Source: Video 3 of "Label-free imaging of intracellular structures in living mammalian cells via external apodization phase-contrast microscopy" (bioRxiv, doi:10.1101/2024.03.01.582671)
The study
The authors place an apodized phase plate outside the objective of an inverted microscope (external apodization phase contrast, ExAPC), a design intended to reduce the halos of ordinary phase contrast, and test what it can show of the inside of living cultured mammalian cells.

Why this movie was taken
It is one of a set of time-lapse films of different cell behaviours, this one made to film cell division in human induced pluripotent stem cells (hiPSCs; the line described in the methods, TKT3V1-7, was made from peripheral blood T cells). No drug treatment or fluorescent marker is described for it. It is a single grey-scale panel; grey level reflects phase shifts of light passing through the cells, not a specific molecule. 100x oil objective, 37°C, 5% CO2, in iPSC culture medium, about 72 h after plating. One frame per minute, 200 frames; the printed clock (h:mm:ss.ms) runs from 0:00:00 to 3:19:00. Scale bar 10 µm.

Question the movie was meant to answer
What can be seen of the cells and their internal structures over time, in particular in any cell that divides?

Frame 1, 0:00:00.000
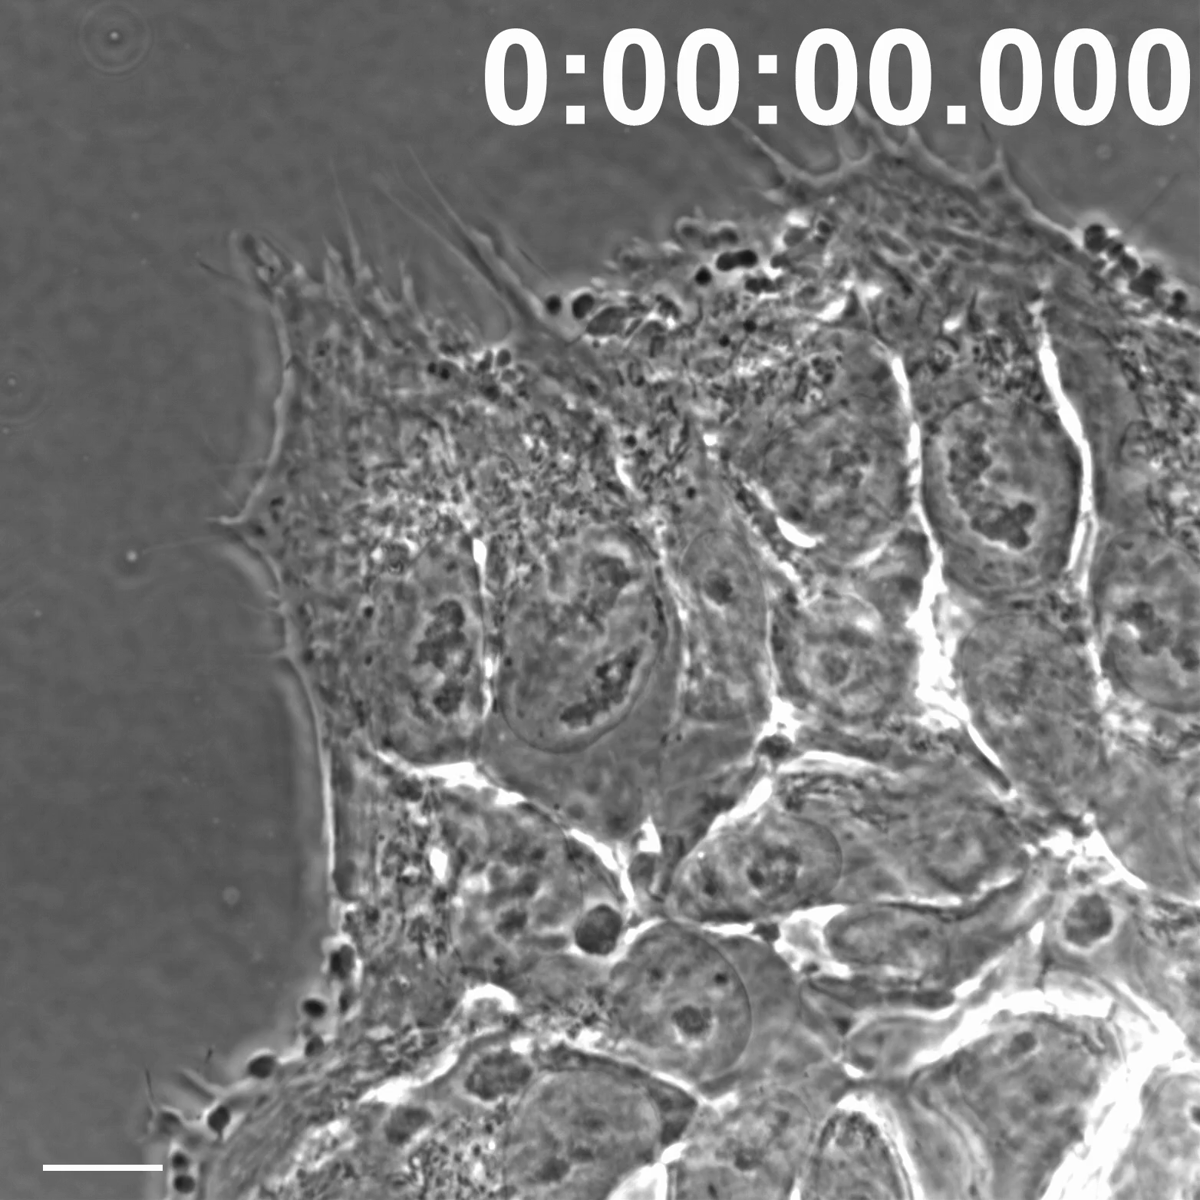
This is the edge of a colony of human iPSCs, epithelial-like stem cells that hold together through E-cadherin junctions and, in other work, cycle quickly with a short G1. Division would require a cell to condense its chromosomes, dismantle its nucleolus and nuclear envelope, build a spindle and split, all while keeping its place among its neighbours. The movie asks how much of this, and of the organelles around it, can be followed from phase shifts alone.

For now the colony looks to be in interphase. Most nuclei, roughly 10–20 µm long, keep a smooth envelope around dense nucleoli, compact and round in some cells, large and lobed in others, as expected of cells making many ribosomes. I see no unambiguous metaphase plate or separating chromosome sets, although the coarse clumps in a few nuclei could hide an early prophase.

The border cells spread a thin skirt over the substrate, with fine filopodia or retraction fibres and a concave, probably actin-braced margin. Their cytoplasm is crowded with granules and short threads, the latter probably mitochondria. Interior cells are packed more tightly, and the bright seams between them mark clefts or steep cell edges, exaggerated by residual halo. Dark round bodies along the border may be lipid-rich droplets, blebs or cell fragments; one frame cannot say.

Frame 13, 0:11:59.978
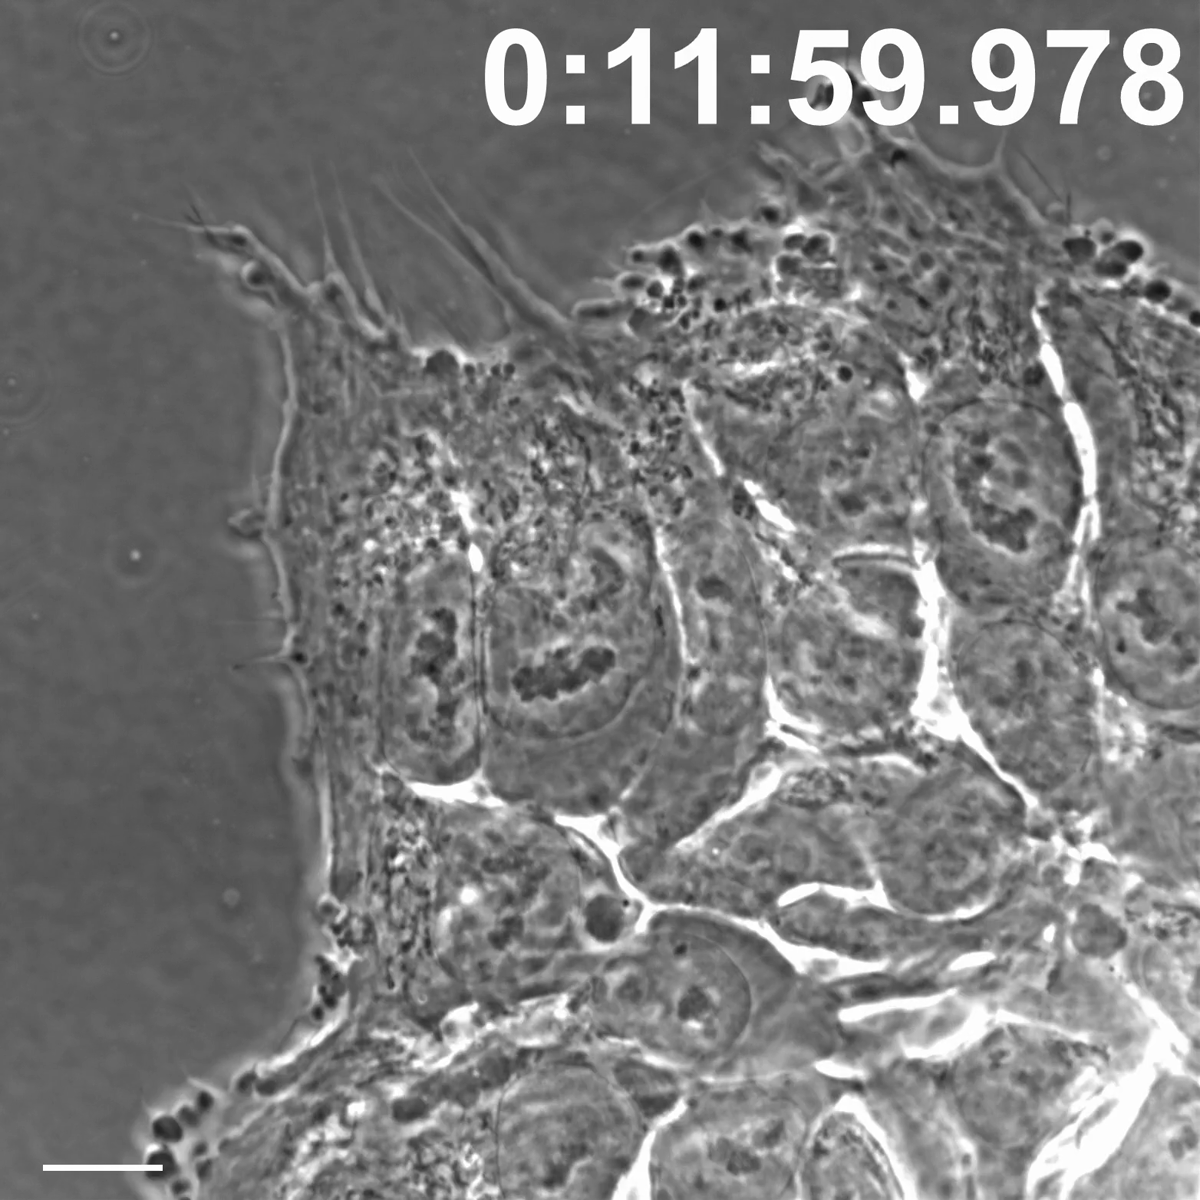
The colony is still in interphase, but its cells are jostling and remodelling their contacts. The large border cell's elongated nucleolus swings from oblique to nearly level. At this moment it resembles a metaphase plate, but the nuclear envelope around it is intact and a second dense body remains above, so I read this as the nucleus turning or its nucleoli shifting, perhaps driven by cytoskeletal forces on the envelope.

Deeper in the colony, a curved cleft opens beneath two adjacent nuclei and a bright seam gradually appears between them. They probably belong to two separate cells sliding past each other, as actomyosin tension tugs on their junctions, rather than to a cell dividing.

At the free edge, the dark round bodies regroup and change size within minutes. This favours membrane blebs over lipid droplets for many of them, though attached fragments remain possible. The upper-left corner pushes out a thin process while the concave margin beneath it largely holds its place.

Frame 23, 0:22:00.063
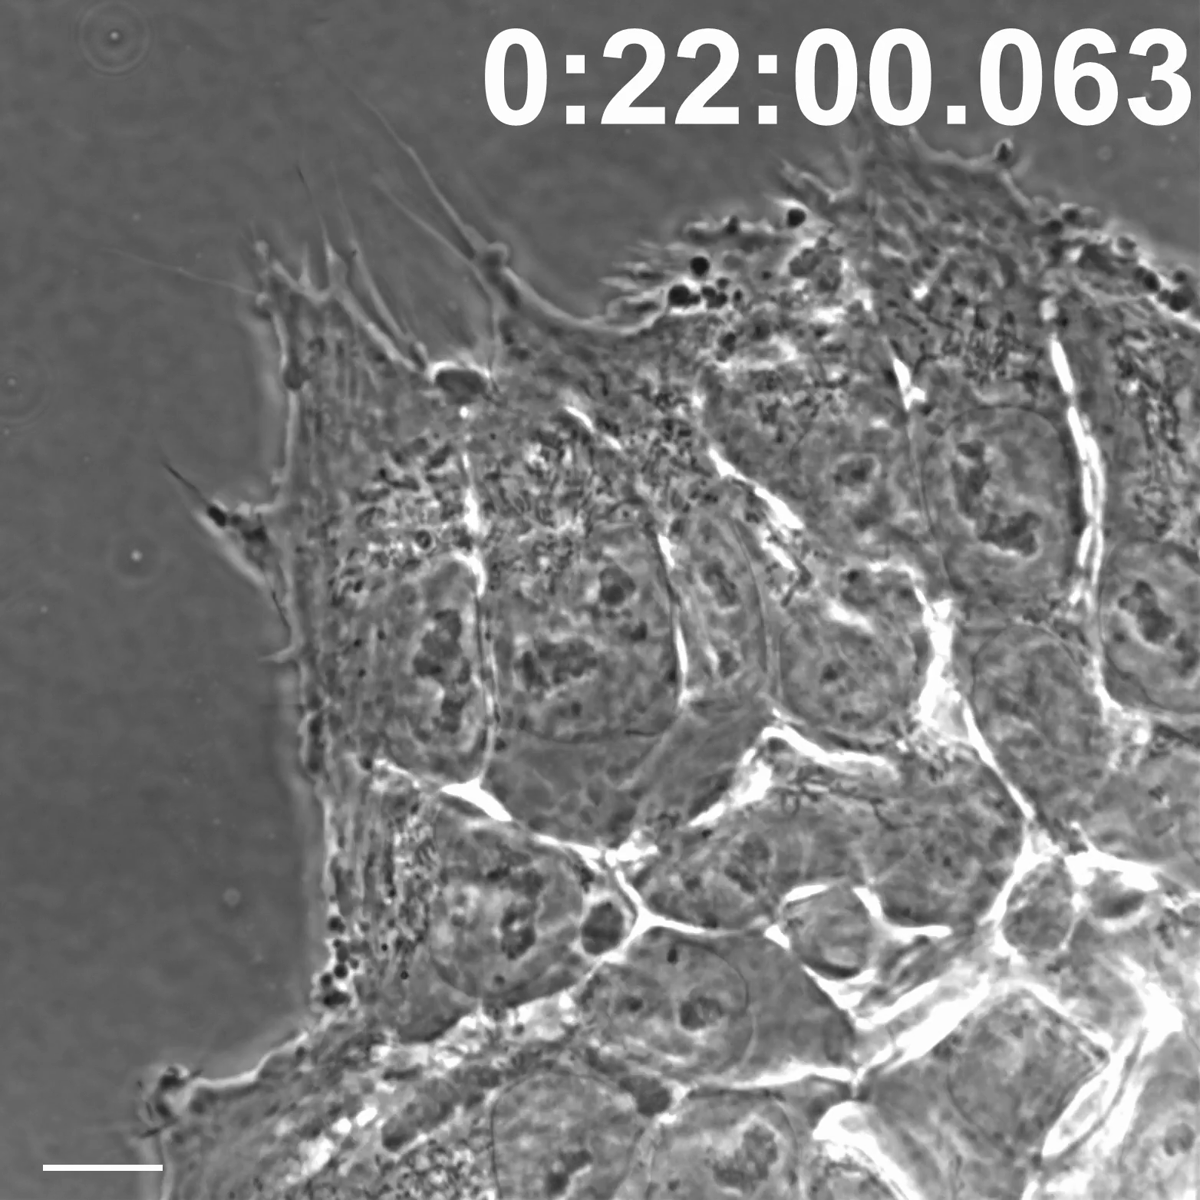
The colony stays in interphase while its contacts and border keep reshaping. In the large border cell, the plate-like body shortens and loosens and its companion becomes a compact ball, all inside a persisting envelope. A metaphase plate would not do this, so these are nucleoli, probably drifting or turning with the nucleus, though slight refocusing could contribute.

Deeper in, the seam between the two adjacent nuclei fades by about 17 minutes, leaving their cytoplasm apparently continuous. That weakens my reading of two cells sliding apart: they may have closed a gap, or be one cell with a transient surface fold. Beneath them, a flattened profile swells into a rounded one that fills the cleft, perhaps a neighbour's protrusion or bleb.

The upper-left corner pulls back, leaving a fine, probably retraction, fibre, while a spiky protrusion broadens from the side margin in the last couple of minutes. Bleb-like bodies along the upper border fluctuate and finally thin out, suggesting local cycles of cortical contraction and recovery.

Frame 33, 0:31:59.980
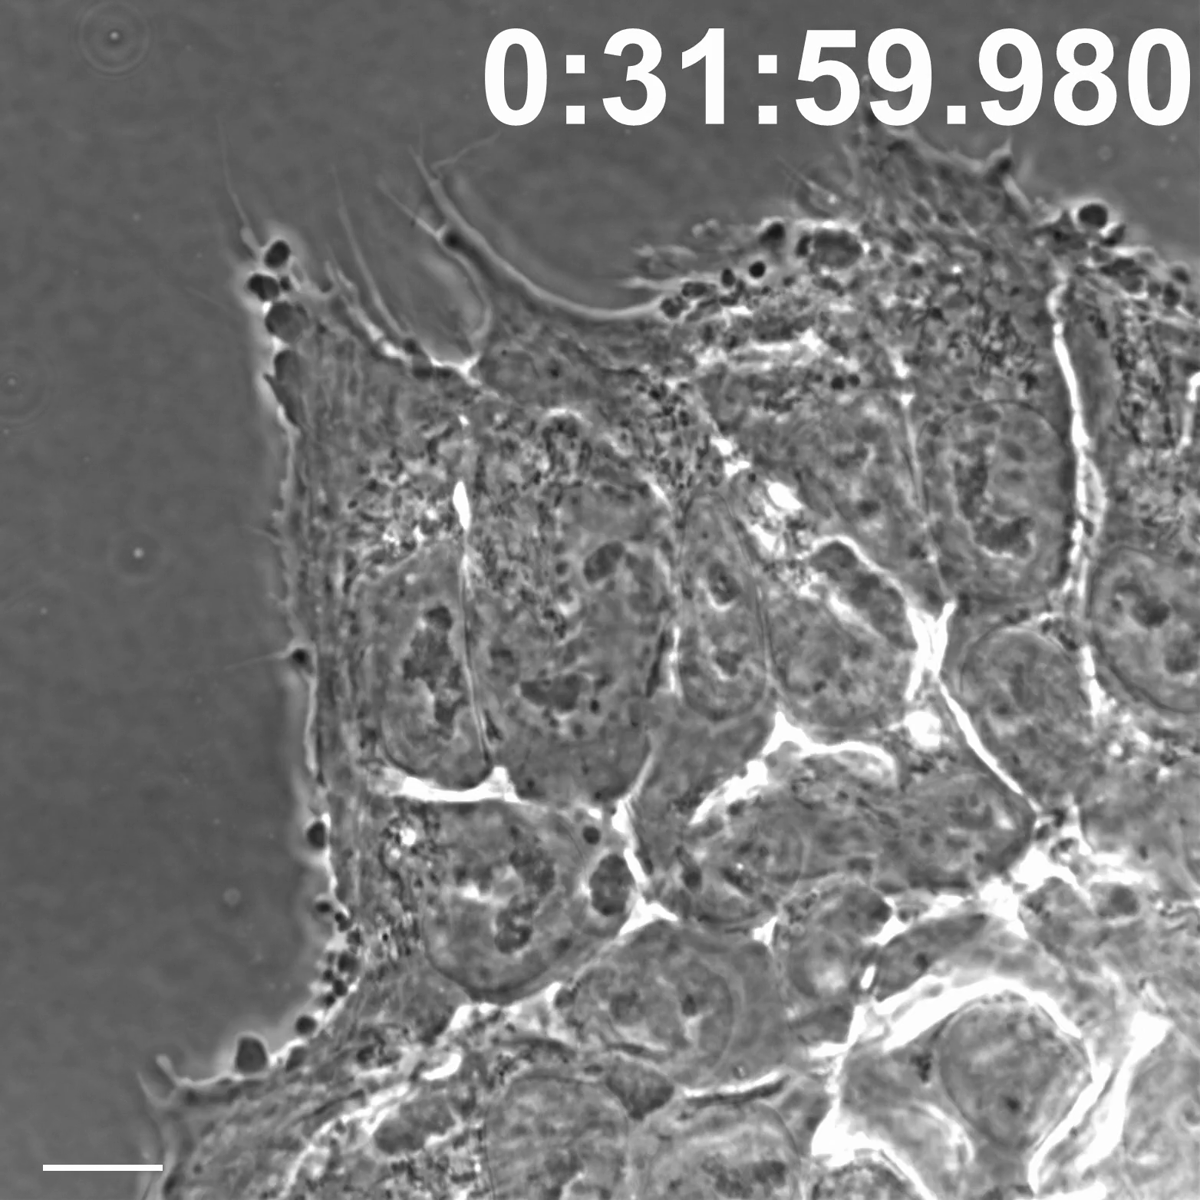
The large border cell is probably entering mitosis, in prophase, while its neighbours stay in interphase. From about 27 minutes its nucleoplasm, smooth until then, grows coarser, and by 31-32 minutes small dark clumps are scattered through it and along the inside of the lower envelope, as expected of condensing chromatin. The envelope can still be traced below them at 30 minutes and then becomes harder to follow, while both nucleoli persist, the larger one compact and ringed by clumps. Cyclin B-Cdk1 activation, known from other cells, would explain this order; slight refocusing could exaggerate the clumps.

Around it, the cells tighten their packing. The rounded profile in the cleft loses its bright rim as it settles against its neighbours, and the contact below the border cell reshapes into a steep seam, perhaps through junction tension.

The free edge enters a new round of blebbing. The spiky side protrusion collapses within about two minutes, so it was exploratory. From about 30 minutes dark round bodies swell in a row at the upper-left corner where the margin had been smooth. Such rapid appearance supports blebs, probably pushed out where contractile cortex detaches from the membrane.

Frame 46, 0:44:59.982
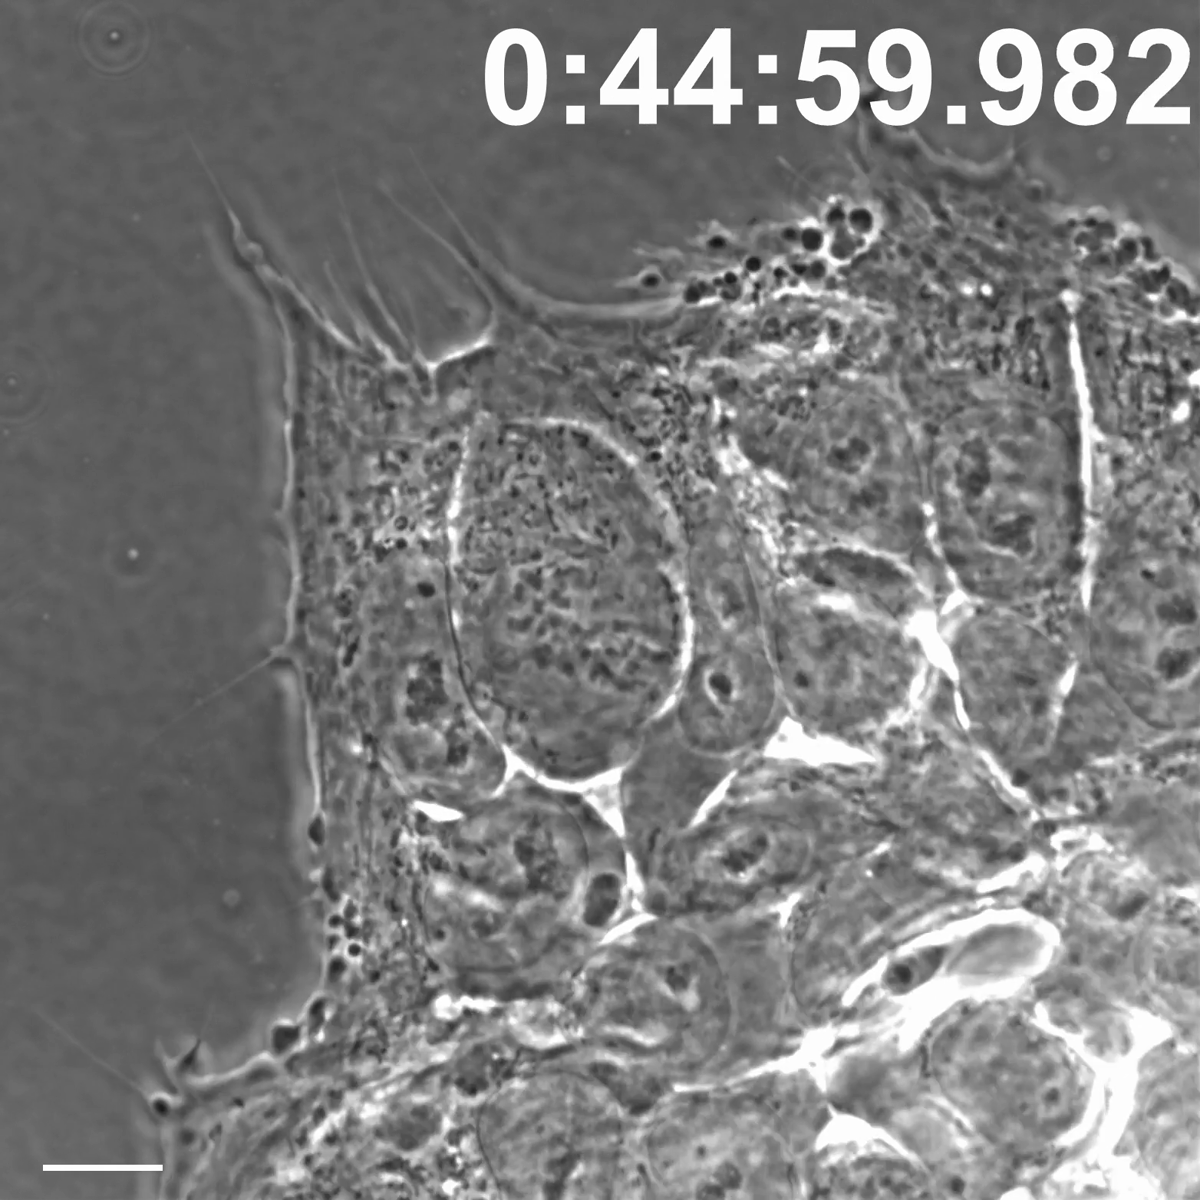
The large border cell has gone from prophase into prometaphase. Both nucleoli are gone by about 34 minutes, as expected when mitotic Cdk1 activity shuts off rRNA synthesis. Short dark rods and curls, the condensed chromosomes, then stand out by 36–38 minutes with no envelope around them. By 45 minutes they form a loose, ragged band across the lower half of the cell, while granules and threads, probably mitochondria, crowd the upper part. Spindle microtubules are presumably capturing and congressing the chromosomes, though no spindle fibres are visible and the band is not yet a tight plate.

From about 38 minutes the cell also rounds into a smooth oval, its bright rim marking steepening sides. In other cells, the RhoGEF Ect2 leaves the nucleus in prophase and activates RhoA to stiffen and round the cortex [PMC3763371], and osmotic pressure adds to it.

Neighbouring nuclei keep their nucleoli. Blebs vanish at the upper-left corner but multiply along the upper border, so blebbing remains local. Deeper in, a slender profile becomes sharply rimmed, perhaps a protrusion lifting into the cleft.

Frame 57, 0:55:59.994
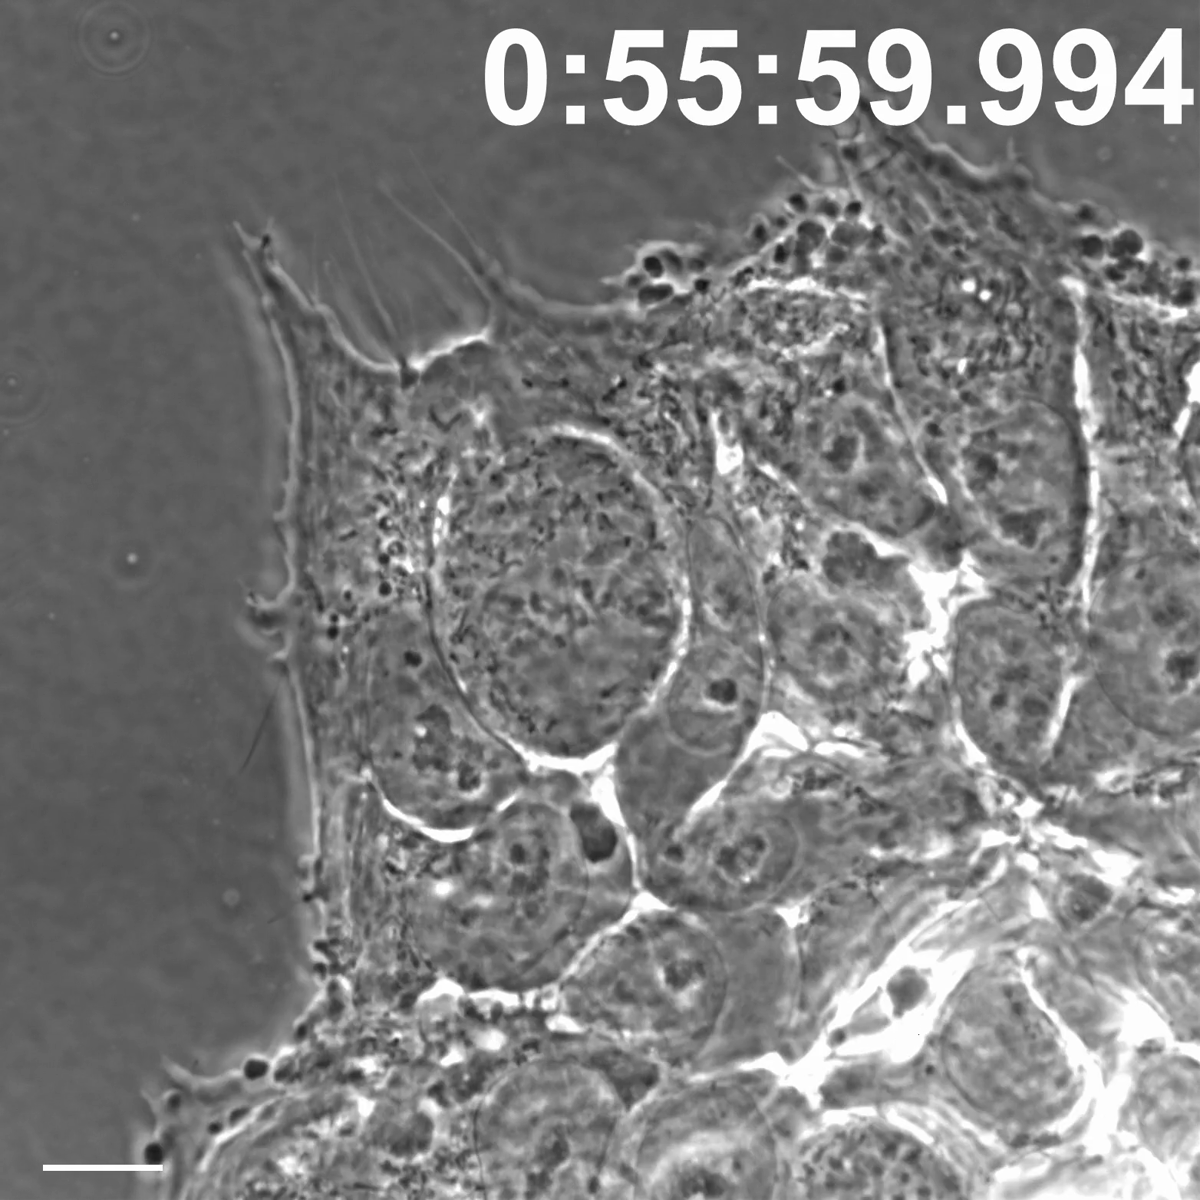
The dividing border cell is still congressing its chromosomes and rounds further: it becomes shorter and wider, with a steep, bright rim. The ragged band narrows to a wavy line at about 47–49 minutes, loosens by 51, and by 55–56 minutes lies again as an uneven row across the middle, with rods still projecting from it. The smooth zones above and below the row are probably the two halves of the spindle, from which microtubules and membranes exclude larger organelles; granules and threads ring them and now also fill the lower edge that was smoother before. This is late prometaphase rather than a settled metaphase plate.

A second cell, at the lower border of the field, has also rounded up. By about 51 minutes its domed profile shows dark blobs and short rods with no nucleolus or envelope, resembling the first cell's chromosomes, though the image border cuts it off.

Neighbours keep their nucleoli, and the contact below the left neighbour lengthens into a curved seam. Deeper in, the sharply rimmed profile narrows and collapses over roughly 8–10 minutes, leaving a small dense body in the cleft. Blebbing continues along the upper border.

